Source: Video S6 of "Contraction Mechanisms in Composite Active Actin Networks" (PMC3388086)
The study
The authors mix purified proteins, with no cells, and ask how the type of actin crosslinker affects the behaviour of networks containing myosin-II motor filaments. Fascin is a polar crosslinker (parallel, unipolar bundles); cortexillin-I is an apolar one. Networks with one, both or neither are compared.

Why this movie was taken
It is the large-scale view of the composite network with both crosslinkers: 10 µM actin, 1 µM fascin, 1 µM cortexillin-I, 0.1 µM myosin-II, with ATP kept constant. Actin and myosin are from rabbit muscle, fascin is human, cortexillin-I is from Dictyostelium. A 1.5 µl droplet sits in dodecane (oil). Actin filaments carry Alexa Fluor 488-phalloidin, so brightness reports filamentous actin; the other proteins are unlabelled. Widefield fluorescence, 10x objective, single panel. The movie opens with a false-coloured title card, which is not part of the time series. Printed clock, apparently min:s, reaching 26:12; frames were captured at 1.19 s, but the file appears to be subsampled. Scale bar 500 µm.

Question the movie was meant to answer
How does the distribution of actin across the whole droplet change over time, if at all, when both crosslinkers are present?

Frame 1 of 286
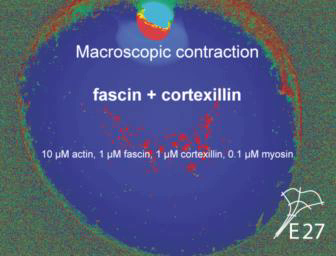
The system is a minimal contractile material: actin filaments, two crosslinkers and myosin-II motor filaments sealed in a droplet under oil, with no cell to organise them. Myosin-II filaments carry many heads, and each head burns ATP to walk toward an actin barbed end, so one motor filament bridging two actin structures slides them past each other. Whether sliding adds up to contraction depends on connectivity: motors and ATP alone do not reorganise an actin solution, and crosslinkers are needed as well (PMC3162599). Fascin packs filaments into stiff bundles of uniform polarity, which give motors a clear track, while cortexillin-I joins filaments regardless of polarity and can probably tie those bundles into a network that passes force over long distances. Because ATP is held constant, the motors should not run out of fuel, and the experiment asks whether local pulling rearranges actin across the whole droplet. Phalloidin reports filamentous actin only and also stabilises it, so brightening should mainly mean that existing filaments have been gathered together.

This frame is the title card, so it cannot give the network's starting state. It shows the droplet outline, a patch at one edge and a scattered arc in the interior, but its colours are unlikely to be a brightness scale, because the empty area outside the droplet carries mixed colours. They may instead encode when each place was brightest. Although the title announces macroscopic contraction, the timed frames must show whether and how actin condenses.

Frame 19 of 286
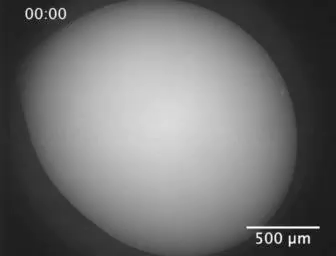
At the start of the clock (00:00), filamentous actin fills the whole droplet, about 1.9 mm across, as one continuous material reaching the oil boundary. The phalloidin signal is smooth apart from one short, faint streak near the rim, with no gaps or dense mass, so motor activity has not yet gathered actin on a scale visible here. The signal fades gradually from the middle to the rim, which probably reflects the droplet being thicker at its centre, plus uneven illumination, rather than central accumulation.

Smooth does not mean unstructured: fascin and cortexillin-I may already have built bundles and small clusters too fine and too overlapped in depth to resolve at 10x. Myosin may likewise be pulling locally, but a single time point cannot show that. The edge patch and interior arc of the title card are absent, so the card probably draws on later times. Any condensation from here must draw in actin that starts spread throughout the droplet.

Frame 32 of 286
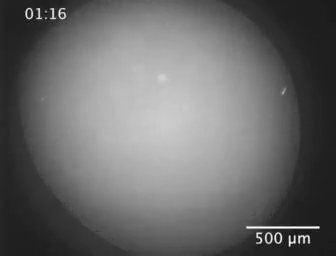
The whole network begins to contract at the very end of this interval. Until 01:10 actin stays spread to the oil boundary, and its signal dims gradually across most of the droplet, most likely from bleaching, since a companion droplet without crosslinkers also dims without contracting. Between 01:10 and 01:16 the pattern changes: a band all round the rim loses several per cent more, about 10% on one side, while the middle brightens slightly. Myosin is probably drawing the outer network inward, as expected if motor stress is balanced inside the network but not at its edge; thin actomyosin sheets with fascin also begin contracting at their boundary (PMC6018151).

A dense spot about 60 µm across, off-centre, emerges as a faint haze by about 00:53 and sharpens. It keeps its place until 01:10, then shifts about 20 µm away from the side that dims most, so it is carried by the network. Local motor pulling may have formed it, but widefield imaging cannot exclude a pre-existing aggregate coming into focus. The short streak near the rim gains contrast without moving, so it is probably stuck to the droplet boundary.

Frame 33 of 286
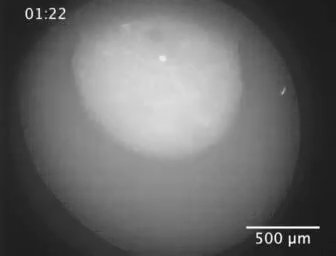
The network now collapses as a whole: within about 6 s, the edge that had just begun to leave the rim draws in to one coherent mass about 1.1 mm across. The surrounding fluid keeps most of its earlier signal, so many filaments may remain there, although unbound dye and out-of-focus light would also contribute.

The far edge retreats at roughly 60 µm/s, far faster than muscle myosin slides a single filament (a few µm/s in other assays). Many small contractile steps must therefore be adding up in series, probably along fascin bundles linked by cortexillin-I. The abrupt acceleration may mean that attachments to the boundary gave way. The off-centre collapse would fit uneven anchoring or connectivity; in light-activated actomyosin gels, the force balance at the boundaries sets how the shape changes (PMC5067607).

The central dense spot moves about 130 µm with the network, whereas the streak at the rim stays put, as expected if it is stuck to the boundary.

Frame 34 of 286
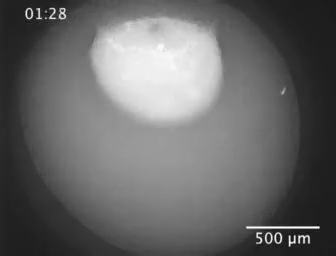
The actin network keeps contracting as one body, from about 1.15 mm to 0.9 mm across in 6 s, and its phalloidin signal brightens as the same filaments are packed into less space. The shortening is graded: the edge facing the droplet centre retreats about 200 µm, the embedded dense spot moves about 75 µm the same way, and the edge nearest the oil hardly moves. Motors therefore seem to be shortening the network throughout its body rather than dragging it as a rigid clump.

The nearly stationary side, with pointed corners where the mass tapers toward the rim, is probably still anchored there, which would explain the off-centre collapse. The far edge now moves at about 35 µm/s, slower than before. Denser actin probably resists further compression, and fluid must be squeezed out through narrowing pores. The surrounding fluid still glows, so some filaments may have been left behind, although out-of-focus light contributes. The rim streak stays put, supporting attachment to the boundary.

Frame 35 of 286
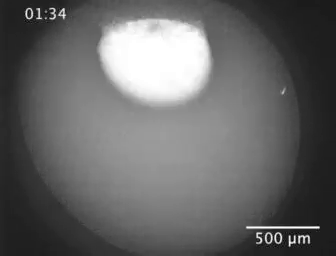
The actomyosin network is still contracting as one body but is slowing: in 6 s it shrinks from about 900 to 785 µm wide and from about 750 to 600 µm deep, losing nearly a third of its projected area. Its inner edge retreats about 135 µm, or roughly 22 µm/s against 35 before, while the side nearest the oil barely moves inward. Growing resistance from compacted bundles, and from fluid leaving through finer pores, probably accounts for the braking.

The tapered corners beside the rim have moved toward each other, one by about 85 µm. I would therefore soften the idea of fixed anchors: attachments there are probably peeling or slipping along the boundary.

Packing has raised the phalloidin signal to detector or display saturation, so density can no longer be read and the embedded dense spot is lost. The surrounding fluid scarcely dims, suggesting that any filaments left there are disconnected from the contracting network.

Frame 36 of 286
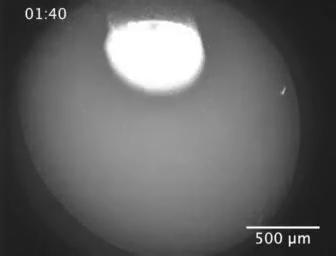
The actomyosin network keeps shortening as one body while slowing further: in 6 s it goes from about 780 to 675 µm wide and from about 600 to 515 µm deep. Its inner edge retreats roughly 85 µm, about 14 µm/s against 22 before. Both dimensions now shrink by a similar fraction, about 14%, and the two flanks draw in about equally, so the pull is probably distributed through the whole mass. The falling edge speed partly reflects the smaller body left to shorten, as well as compaction and drainage of fluid.

On the side facing the oil, the network has packed into a sharper, denser edge, and its sparse notch has nearly filled. Dim, tapered strands still reach from the corners toward the rim; these are probably thinned remnants of the boundary attachment, their bases drawn closer together, which fits slipping or peeling. The surrounding fluid barely changes, so little actin is visibly being recruited from it.

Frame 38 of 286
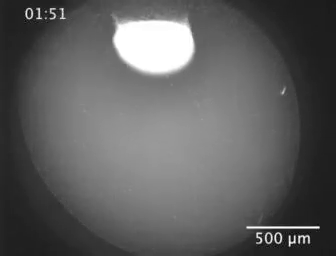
The actomyosin network is still tightening and has not yet reached a limit. Over about 11 s it shortens from about 675 to 555 µm wide and from about 510 to 375 µm deep. Its inner edge retreats at roughly 11 µm/s, then 10, against 14 before, so the braking is now gentle. Myosin probably still generates stress throughout the mass, balanced increasingly by packed bundles and slow drainage of fluid.

The oil-facing edge hardly moves, and its notch has closed. The tapered strands persist, but their bases near the rim draw together by some 90 µm, strengthening the case for slipping or peeling attachments.

A tiny actin speck at the inner edge at 01:46 stays put while the edge withdraws past it, so that fragment probably lost its connection to the network. Other specks have become visible in the fluid; they may be small separate clusters or simply aggregates entering focus. None is visibly drawn toward the mass.

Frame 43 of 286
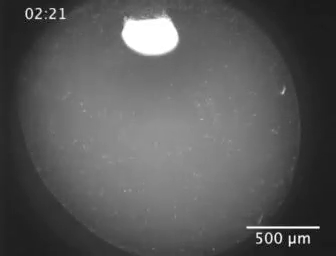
The actomyosin network is still contracting, but each second now shortens it much less. Over 30 s it shrinks from about 555 to 390 µm wide and from about 375 to 270 µm deep, halving its projected area while keeping nearly the same proportions, as expected if motors pull throughout the mass. Its inner edge slows steadily from about 8 to 2 µm/s. With ATP constant, this braking probably reflects tightly packed bundles resisting compression and fluid draining slowly, rather than lack of fuel.

The strands toward the rim have shortened into ragged tufts, and their bases have drawn together by about 200 µm, further supporting sliding or peeling attachments.

Actin specks now appear throughout the remaining fluid, growing in number and contrast but staying in place. Motors and crosslinkers are probably gathering leftover filaments into small, disconnected clusters; aggregates settling onto the focal plane or sticking to the droplet surface remain an alternative. None moves toward the mass, so it is not visibly pulling on this residual actin.

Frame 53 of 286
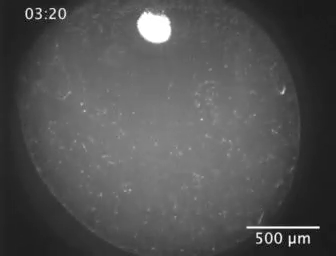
The actomyosin network is still shortening. Over 59 s it narrows from about 390 to 230 µm at a nearly steady pace, and its inner edge keeps retreating at about 1.4 µm/s. Motors probably still generate enough stress to squeeze fluid from a very dense gel, although saturation hides its density.

Shrinkage is no longer proportional: depth falls only from about 260 to 210 µm, so the flattened mass becomes nearly round. By 03:20 its oil-facing side has advanced toward the rim while the inner side moves the same way. The ragged tufts have probably been reeled in, pulling the body toward its remaining attachment.

Actin specks multiply and brighten across the droplet, including a ring-like group, but hold their positions. This favours clusters stuck to the droplet surface and growing by capturing leftover filaments. The fluid's dimming would fit that uptake, but bleaching could also explain it.

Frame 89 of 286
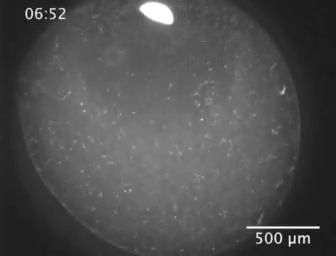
The condensed actomyosin body finishes moving toward the rim and then stalls. Its inner edge travels about 120 µm rimward, mostly by 04:30 at about 1.5–2 µm/s, and is nearly still from about 05:06, apart from a drift of about 10 µm back inward by 06:52. The ragged tufts are gone, so the body has probably reeled in its last tethers and reached the boundary, though that stretch of boundary lies just outside the view and passive sliding along the curved droplet surface is possible. It changes from nearly round to a tilted lens, about 250 by 125 µm. Its length has stopped shrinking, so turning or flattening against the boundary could explain the smaller projected area as well as further contraction. The stall probably marks a balance between motor stress and packed bundles, not exhausted ATP.

The actin specks stay put, as expected if stuck to the surface. A dimmer zone deepens beside the body while the far fluid hardly changes, which uniform bleaching would not produce. Loose filaments there may have been captured or diluted by expelled fluid, or the zone may simply have lost the body's out-of-focus glow as it moved away; no inward stream is visible.

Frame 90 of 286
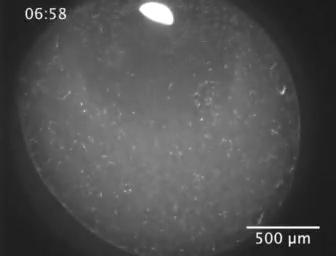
The actomyosin system has not visibly changed over these 6 s: the condensed body keeps its lens shape and its place at the rim. Any movement of its edge is below roughly 1 µm/s, whereas the same length of time during the collapse moved the network edge by hundreds of micrometres. This supports the stall already described, with motor stress probably held in balance by tightly packed, crosslinked bundles. A static outline does not show that myosin has stopped, because motors could still be cycling under load inside the saturated mass.

The actin specks, including the ring-like group, also keep their positions, so the body is not measurably pulling on them and they are not drifting freely. If they are stuck to the droplet surface, however, they cannot report slow flow in the fluid. The dim zone beside the body persists, with only slight shading differences that are too small to count as further depletion.

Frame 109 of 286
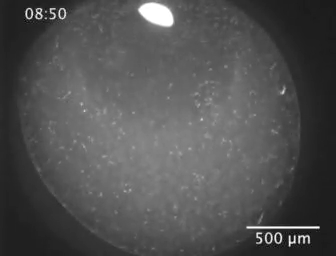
The condensed actomyosin body is no longer shrinking and, if anything, spreads slightly. Over 112 s its inner edge creeps about 15–18 µm back toward the droplet interior, roughly 0.15 µm/s, while its opposite side stays near the rim and its length hardly changes. The actin specks around it hold their positions, so the droplet itself has not shifted.

A slow tilt or settling of the body against the curved boundary is probably the simplest explanation. Slight relaxation as crosslinks rearrange, or uptake of nearby filaments, would also fit, and because the signal is saturated, a small brightness rise could widen the apparent outline. The balance I proposed between motor stress and packed bundles therefore needs softening: the body is nearly stalled, not strictly static.

The depleted zone persists beside the body and the ring-like group of specks is unchanged, so the leftover actin is not visibly being drawn in. Large-scale redistribution has paused, which does not show that it is over.

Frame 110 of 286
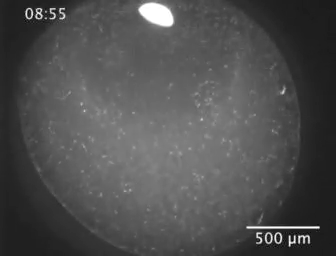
The actomyosin system does not visibly change over these 5–6 s. The condensed body keeps its lens shape and its place at the rim, and the actin specks, including the close pair and short streaks within the fluid, stay where they were to within a few micrometres. The slow spreading I described, about 0.15 µm/s, would amount to less than a micrometre here, so this interval can neither confirm nor rule it out.

The stillness of the specks is also weak evidence on its own, because a micrometre-sized cluster diffusing freely would barely move a resolvable distance in this time. Their fixed positions over minutes remain the better argument for attachment to the droplet surface. The depleted zone beside the body persists; the whole droplet dims by about 3–4% at once, which is a video refresh rather than actin loss. Motors may still be cycling under load inside the body, but they are not visibly redistributing actin.

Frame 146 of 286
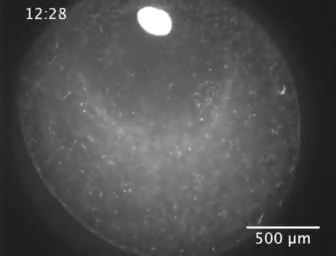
Large-scale redistribution has resumed. The leftover filaments are gathering into a second, diffuse network: from roughly 10:30 a faint arc of phalloidin signal strengthens at the border of the depleted zone, its middle gaining about 10% by 12:28 while the fluid outside its arms dims. The arm beside the ring-like group shifts inward by about 40 µm. Bleaching could not brighten a band. Myosin and crosslinkers have probably reconnected this sparse actin until tension spans it.

The condensed body stays almost still until about 10:06, then moves away from the rim. Its inner edge advances about 60–75 µm, fastest at roughly 0.8 µm/s around 11:00 and then slowing, while its outer edge follows by about 25 µm. Its lens shape becomes rounder, probably by tilting or release from the boundary rather than by gaining much actin. The new network may be pulling it through faint links, though no strand is visible and fluid flow could also carry it. The specks remain fixed throughout, supporting surface attachment and ruling out droplet drift.

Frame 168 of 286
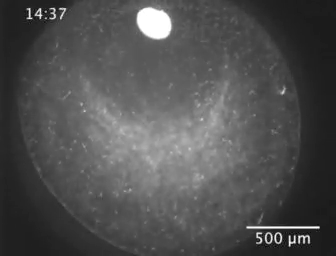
The leftover actin is now contracting as a second network, and material converges on the middle of the arc from its far side as well as from both arms. The arc brightens and sharpens, the arms shift inward by roughly 15–30 µm, and the material on the far side, toward the opposite rim, withdraws by a similar distance as the fluid behind it dims. Loss outside with gain inside the band strengthens the case for real gathering, since neither bleaching nor a focus change alone readily explains both. A V-shaped dense feature within the arc gains contrast from about 13:32, probably where converging bundles fold together.

The network moves at only about 0.1–0.25 µm/s, hundreds of times slower than the first collapse. The sparse remnant probably has fewer connections through which motor steps can add up, and may also be dragging on the droplet surface.

The condensed body keeps inching toward the arc, its inner edge slowing from roughly 0.25 to 0.15 µm/s while its outer edge barely moves. It looks rounder, so continued tilting is likely, although faint links or flow could also pull it. The ring-like specks stay fixed as the nearby arm shifts, so they seem mechanically uncoupled from this network.

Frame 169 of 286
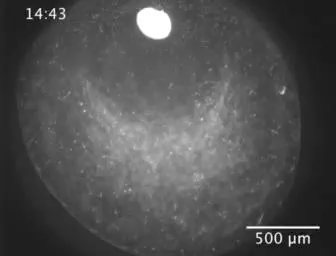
The second actin network does not measurably advance over these 6 s. At the 0.1–0.25 µm/s I estimated, it should move only about 1 µm, which is below what this view resolves, and the V-shaped dense feature and the arm beside the ring-like group indeed keep their places. The condensed body also holds its position and shape.

The arc looks crisper and more mottled, but the stationary specks sharpen at the same moment, so this is probably a refresh of the video compression rather than sudden bundling. The clearer view does show that the arms taper into narrow strands running along the arc, as expected if motors and crosslinkers have aligned filaments into bundles that carry tension around the depleted zone. Stillness here therefore fits slow, continuing contraction, and does not indicate a stall.

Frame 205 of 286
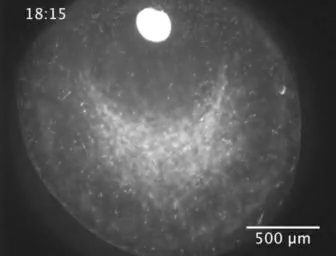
The second actin network keeps condensing and is now coarsening from within. Its smooth haze breaks up steadily into bright foci, roughly 25–50 µm across, with dimmer gaps between them, as expected if motors gather filaments into local clusters faster than the sparse network can shorten as a whole. The fluid on its flanks and far side dims as the band brightens, so it is probably still drawing in leftover filaments, and crosslinkers would hold what it collects.

The network shortens toward its own middle, but slowly. Its far side withdraws by about 30–45 µm and both flanks by about 25–35 µm, or 0.1–0.2 µm/s, the arms shift inward by about 15–25 µm, and the central inner edge barely moves. Movement converging from several sides suggests tension generated within the band rather than a pull from the condensed body. The arms narrow into sharper strands, consistent with bundles aligning under tension. The V-shaped feature blends into the mottled network, so I would no longer treat it as a lasting fold.

The condensed body rounds further, its inner edge advancing about 20 µm while its outer edge hardly moves. No visible strand joins it to the second network, and the surface specks largely stay fixed.

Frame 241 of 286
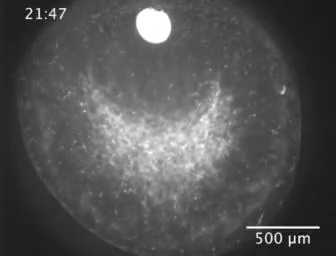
The second actin network is still condensing, and its right side now leads the motion. The right arm swings inward by about 25–50 µm, fastest at its tip and faster than in the last interval, and the flank outside it moves in by about 50 µm. The left arm follows by about 15–25 µm and the far side by a similar amount, while the central inner edge barely shifts. The right arm narrows and brightens as it comes to lie against the ring-like group of specks, as expected if motors are drawing bundles together under tension. The inner part of the ring stays in place, so it is probably held by the droplet surface.

Foci throughout the band brighten and grow more distinct, while the right flank gains a sharp, ragged border with darker fluid beyond. Loose filaments there have probably been joined to the network by crosslinkers and drawn in. Slow shortening alongside local clustering suggests that motor pulling is only partly transmitted across this sparse network.

The condensed body's inner edge advances only about 10 µm, too little to show a pull from the second network, and no strand visibly links them.

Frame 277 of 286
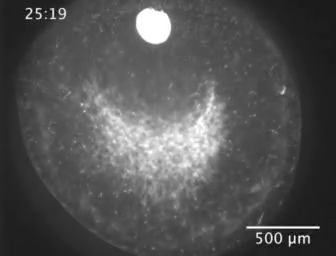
The second actin network keeps contracting, and its right side is compacting as well as shifting. Its ragged outer flank withdraws gradually by about 40–70 µm, roughly 0.2–0.3 µm/s, and the bright ridge of the right arm moves inward about 30–45 µm, while the middle of the arc moves under 10 µm. That difference squeezes the material in between and raises its phalloidin signal. Motors are probably shortening crosslinked bundles within this region, with denser actin toward the middle resisting. The left arm also slides about 20–35 µm, largely along its own length toward the middle, but its outer flank and the central inner edge hardly move, so contraction remains uneven, perhaps because connectivity or surface drag varies around the band.

A few specks stay behind in the darker fluid beside the retreating flank, as expected if they are stuck to the droplet surface. The inner side of the ring-like group is also fixed, but its outer side is overrun or drawn in with the arm, so the group is not entirely independent of this network. The condensed body is nearly still, giving no sign that this contraction pulls on it.

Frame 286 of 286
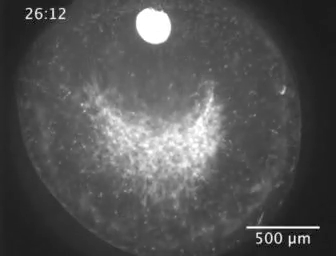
The second actin network is still contracting as the movie ends, mainly on its right side: over 53 s the ragged outer flank and the right arm's bright ridge each draw in by roughly 5–10 µm (about 0.1–0.2 µm/s), while the left arm creeps a few micrometres and the central inner edge barely moves. Flank and ridge move too similarly here to show further squeezing between them, but the middle of the band holds still as they approach, and its foci persist. Motion this late suggests that myosin still has fuel, so the slow pace probably reflects sparse connectivity and surface drag. The condensed body stays still, with no visible strand linking it to this network.

Across the whole droplet, then, actin that began spread out is strongly redistributed, first by a collapse within seconds into one mass that goes on compacting for minutes, then by slow gathering of the remnant. Fascin bundles joined by cortexillin-I probably transmit the motor forces over these distances, but this movie alone cannot separate their roles. The final frame is not an end state.

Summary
Myosin-II motors slide actin filaments, and crosslinkers determine how far that pull travels. Fascin probably builds stiff bundles, which cortexillin-I joins into a continuous network. At 00:00 actin filled the droplet, and to 01:10 it only dimmed gradually while a small spot sharpened. By 01:16 the network was drawing in from all round the rim, and in the next 6 s it collapsed as one body, about 1.1 mm across, its edge moving at roughly 60 µm/s. It then slowed, probably because packed bundles resisted and fluid drained slowly, narrowing to about 230 µm by 03:20. The body came up close to the rim and stalled around 05:06, then moved inward and rounded from about 10:06.

Leftover filaments formed a second network. A faint arc was strengthening from about 10:30, contracted toward its own middle from several sides, broke into bright foci and was still compacting at 26:12. It moved at only about 0.1–0.3 µm/s, probably because sparse actin is poorly connected or drags on the surface. Constant ATP makes fuel shortage an unlikely cause.

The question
Actin is strongly redistributed across the whole droplet. It goes from a continuous network to one dense body near the rim, followed by a second, looser arc in the interior, with dimmer fluid around both. Frames 19, 32 and 33 show the spread-out start, the first inward movement and the collapse; frames 34–53 show compaction; frames 146–286 show the remnant gathering. For the distribution itself, the movie answers clearly. It answers only partly beyond that: saturation hides how much actin the body holds, bleaching complicates losses, the fluid keeps most of its signal after the collapse, and the arc was still changing at the end. It does not show that both crosslinkers are required: in companion movies at the same actin concentration, droplets with cortexillin-I alone or fascin alone also contract, while a droplet with neither stays spread out.

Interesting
1. The network held for over a minute, began drawing in between 01:10 and 01:16, and collapsed toward one side within seconds. Starting at the rim would fit motor stress that is unbalanced only at the edge, as in thin actomyosin sheets (PMC6018151); failing boundary attachments could add to the abruptness. I am confident of the timing, less of the cause. Imaging every frame, cutting the edge by laser, or passivating the droplet surface would test this.

2. The second network formed as an arc around a depleted zone facing the condensed body. The first network may have swept that zone clear, leaving filaments that needed minutes to reconnect. The fascin-only droplet also draws in faint later shells around its first mass, whereas the cortexillin-only droplet shows no second network by 09:53, so fascin may matter here; but these are single droplets, and that movie stops before this arc strengthens. The arc is clear; its origin is a guess. Photoactivating actin in selected regions before collapse would trace its source, and labelled myosin would show whether motors remain there.

3. The stalled body moved inward and rounded while the arc strengthened, and its projected area nearly doubled from 05:06 to the end with little change in length. Turning of a lens-shaped body, release from the surface, faint links or fluid flow could each contribute; no strand is visible, so confidence is low. Confocal depth imaging with tracer beads, plus laser cuts between the two masses, would distinguish them.

